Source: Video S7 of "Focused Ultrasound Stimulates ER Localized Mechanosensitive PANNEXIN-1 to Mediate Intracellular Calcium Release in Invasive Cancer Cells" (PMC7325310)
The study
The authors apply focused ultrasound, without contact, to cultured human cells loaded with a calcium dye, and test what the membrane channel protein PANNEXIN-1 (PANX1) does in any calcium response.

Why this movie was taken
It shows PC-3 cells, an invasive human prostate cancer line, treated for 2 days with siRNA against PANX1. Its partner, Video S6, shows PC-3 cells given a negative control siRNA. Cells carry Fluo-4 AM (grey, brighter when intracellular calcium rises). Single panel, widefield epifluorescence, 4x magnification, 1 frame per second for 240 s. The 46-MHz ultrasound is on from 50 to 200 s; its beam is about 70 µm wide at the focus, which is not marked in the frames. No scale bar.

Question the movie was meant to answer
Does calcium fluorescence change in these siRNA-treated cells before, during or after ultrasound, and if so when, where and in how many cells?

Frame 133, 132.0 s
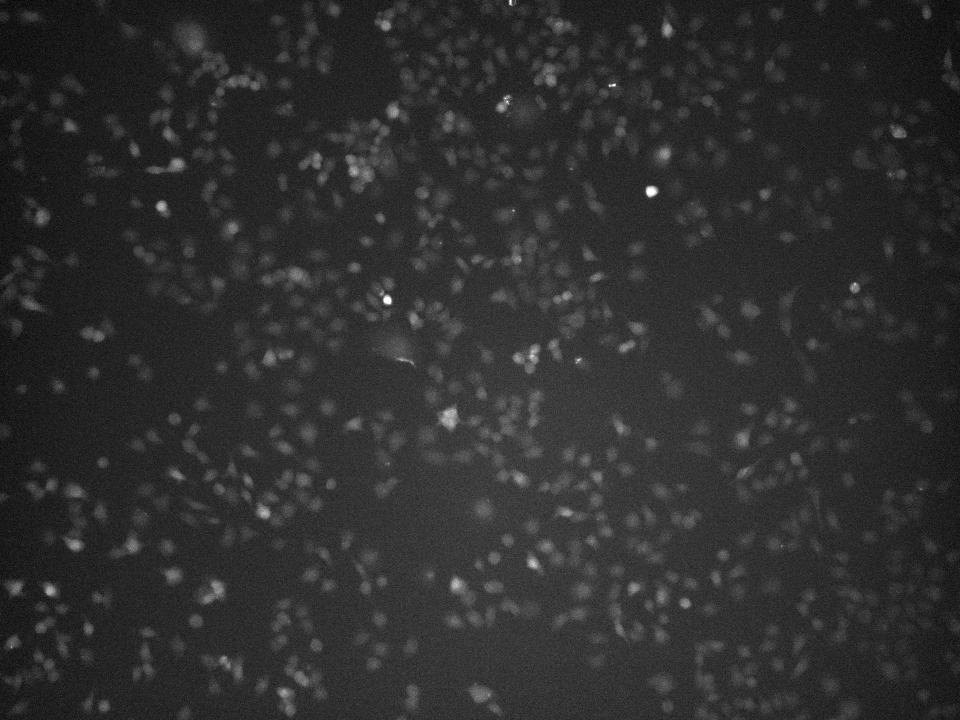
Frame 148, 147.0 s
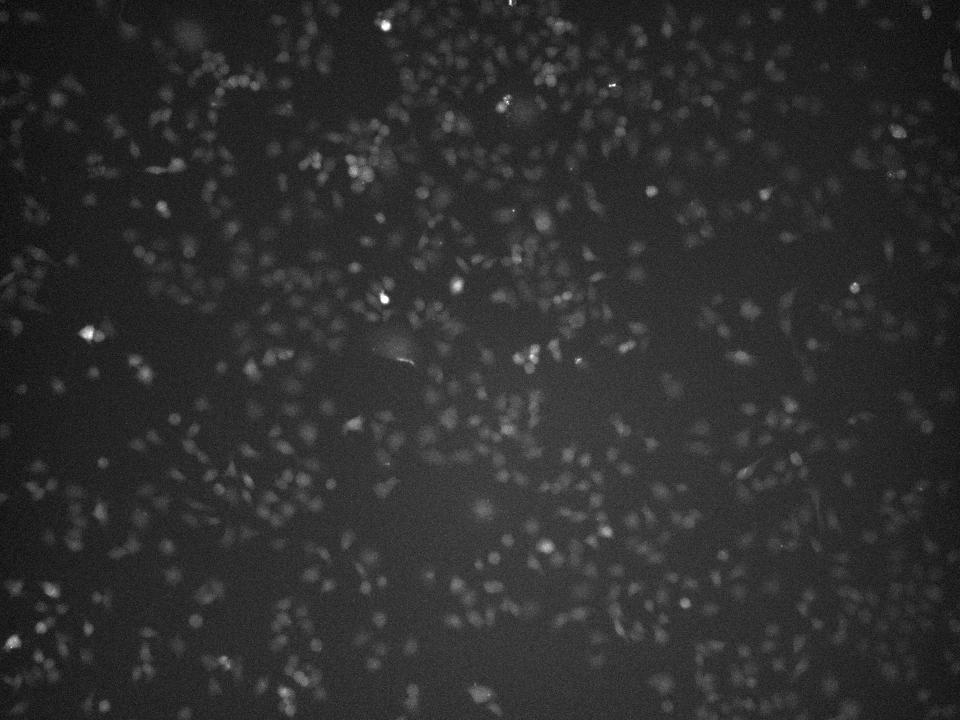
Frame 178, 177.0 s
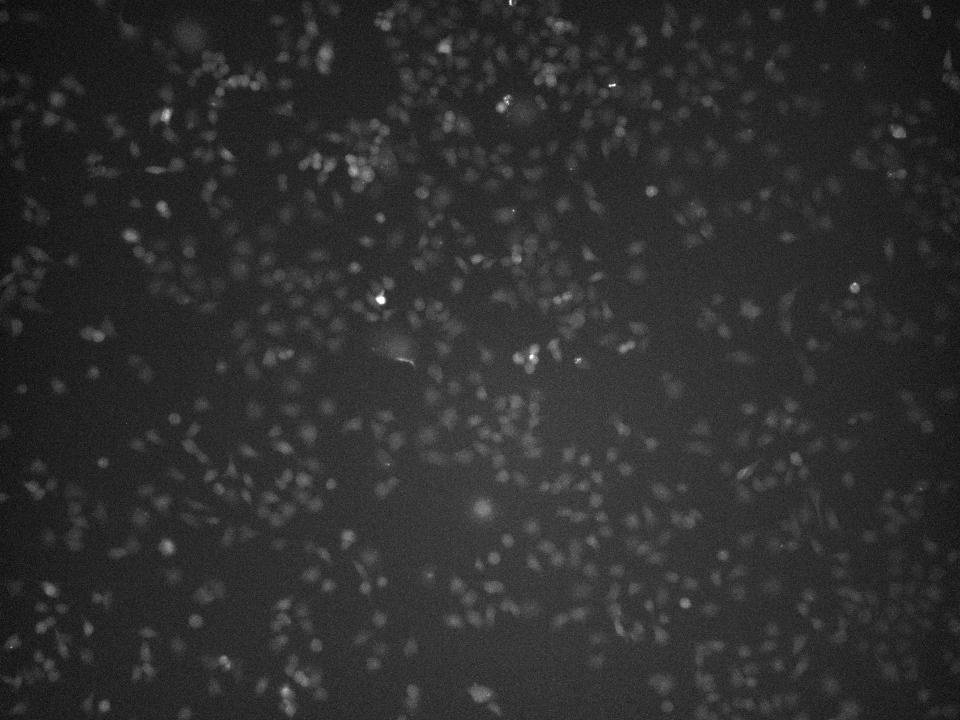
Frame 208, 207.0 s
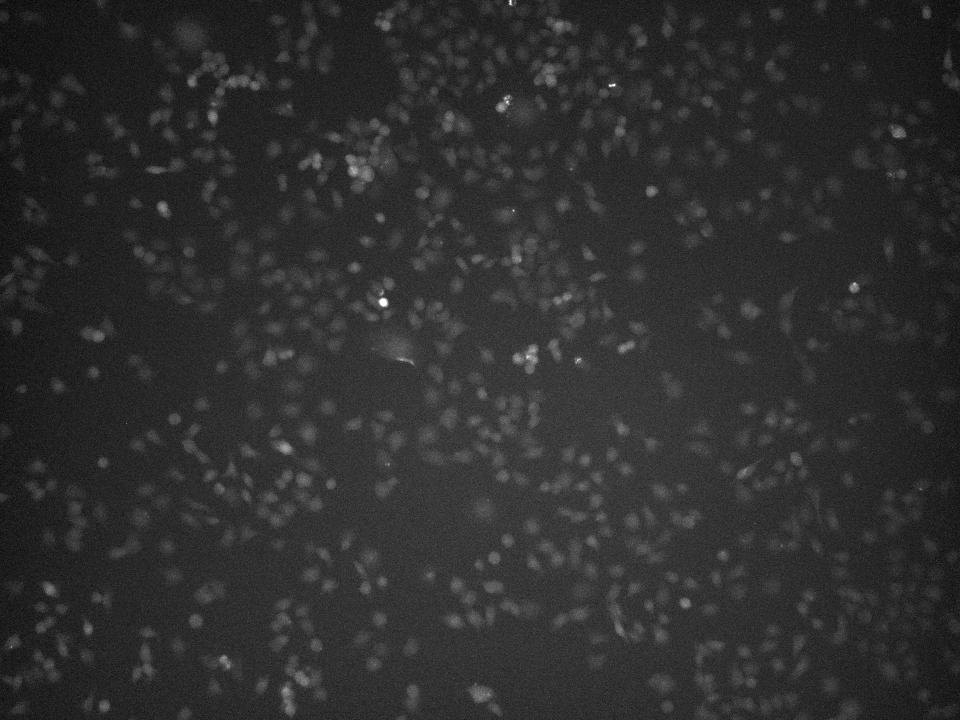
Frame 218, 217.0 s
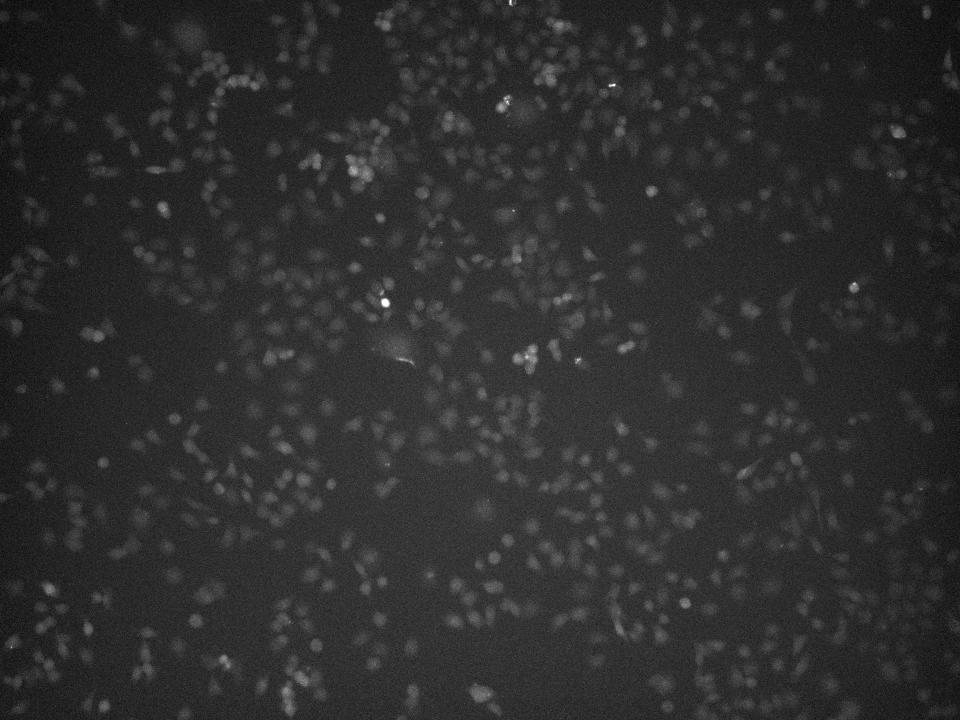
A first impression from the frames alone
A small part of a rounded cluster stays raised for about a minute late in sonication, then falls after the beam stops. From about 144 s one small spot or cell in this cluster is brighter than at baseline. It stays so at 157, 177 and 198 s, then is clearly dimmer by 205 to 212 s. The notes describe the standing clusters as barely changing. Typical transients here last 10 to 20 s and were dying out by then, so a plateau ending near beam offset is different. It could be sustained mechanosensitive calcium entry in a cell with failing clearance. A dye-rich body tipped or pushed into focus by flow is equally plausible, and its fall would then be the body relaxing, like the displaced cell. Both readings make it a candidate direct readout of ultrasound force rather than of the travelling messenger.

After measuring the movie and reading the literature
Late glow is a bright speck being moved
A spot in a clump of cells that seems to hold raised calcium late in the ultrasound is most likely a bright speck that is pushed sideways onto a neighbouring cell when the sound starts, and that begins to slide back within about a second of the sound ending.

The decisive tests, a calcium-insensitive dye and a focus series, cannot be run on this film. What can be measured favours motion, in one spot (n = 1).

The first reader's intensity description is right: one spot in a clump of rounded PC-3 cells brightens late in the ultrasound and dims at its end. The still frames hid that it moves. Before ultrasound it is a two-lobed bright speck in a gap between cells. Between 48 and 49 s it starts to move right, with the cell above it, and in the same second the displaced bright cell jumps left. The speck creeps about 7 pixels and comes to lie over a neighbouring cell. From about 138 s it becomes compact and its peak climbs until it clips. Between 198 and 199 s it loses about three quarters of that gain, then spreads and slides back, as the displaced cell also turns. Ordinary transients lose a median 10% of their height in their fastest second.

The same push is seen in all five PC-3 movies when every detected object is counted. At onset 177 of 3,152 shift by more than half a pixel, against 3 of 3,205 in a window before sound; 157 of the 177 move back at offset. In this movie it is rare: 6 of 508, 4 of them returning. The HEK movie gives only 2 of 694, too few to say whether non-signalling cells behave alike.

Several measurements do not fit simple sliding. The centroid is steady from 130 to 198 s while the peak rises. Local light is about 7% above its later value, and the speck's sharp light grows about fourfold. Tilt, merging lobes or movement into focus could do this; none was measured. An adjoining cell patch rises from 50 to 58 and falls only to 54. A small calcium rise under the clipped spot therefore remains possible, but the left and bottom cells stay flat.

So of the reader's two explanations, a bright body moved by the sound is better supported than sustained calcium entry. That streaming or radiation force moves it, and that it is debris, are inferences.

Fig 4, which shows this experiment, has no such plateau, and searches of the paper's text returned nothing on moving cells. The same group's 2017 paper already reports false positives from moving hyperfluorescent debris in this assay. This is a known kind of artefact; the timed creep and recoil is the only addition. Whether it alters the published counts was not tested.

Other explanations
(a) Sustained mechanosensitive calcium entry as the main cause, about 6%. For: plateau during sound, loss at offset, the local light gain, and an adjoining cell patch rising 50.4 (100-130 s) to 58.3 (165-197 s) and then 53.9 at 199-204 s. Against: loss in 1 s with return motion and reshaping; that patch stays at 53.6 at 230-240 s; left and bottom mates stay near 74-77 and 47-52. The upper-cell patch (22 to 48) is dominated by that cell moving through a fixed box, so no clean calcium trace exists for the covered cells. (b) A small calcium rise added to the motion: not excluded under a clipped, moving spot; about 15%, compatible with the best explanation rather than competing with it. (c) Merged ordinary transients, under 2%: one smooth rise and plateau. (d) Lamp, background or whole-field change, about 3%: background rises from about 49 to 58 during sound but slowly and does not fall at 199 s (59.7 at 200 s); a local focus change belongs to the best explanation.

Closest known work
Nearest: PMC5545605 (opened; same group, 2017, same assay). It says a few points in RT112/84 and in 2-APB-treated PC-3 cells are 'false positives arising from movement of hyperfluorescent debris in the Petri dish'. Same: assay and artefact class. Left over here: a timed creep and recoil, and one minute-long false plateau; I read only the passages around my search words, so it may say more elsewhere. PMC9583098 (opened in part): acoustic streaming shears and detaches adherent cells; different device, no calcium. PMC3368843 (opened in part): radiation force bends primary cilia and raises calcium in osteoblasts. PMC7804118 (abstract only): streaming shear activates Piezo1, a real calcium effect.

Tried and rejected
Selected-mover traces: sizes and return were biased by selection, and the HEK set was chosen by a looser rule, so its weaker recoil cannot be compared; replaced by unselected counts. Late sham window (183-195 s): 3/506 S7, 16/595 S6, 10/678 S1, 1/698 S4, 0/700 S5, 0/698 S2; in S6 this equals the offset count (16/580), because calcium flashes disturb tracking, so raw offset counts are not evidence there; direction of return is (12/17 back at offset, 3/17 in sham). Plateau-then-drop detector: flooded by ordinary transients, no use for PC-3. First automatic tracker: finds the displaced cell, but some largest shifts hit its 14-px limit and may be mismatches. Overlap test: speck peak 155 plus 82 at landing place exceeds the clipped late peak 197; overlap is ample, not quantitative. Displaced-cell bump near 120 s: probably a neighbour's flash inside the box. Repeated frames: none.

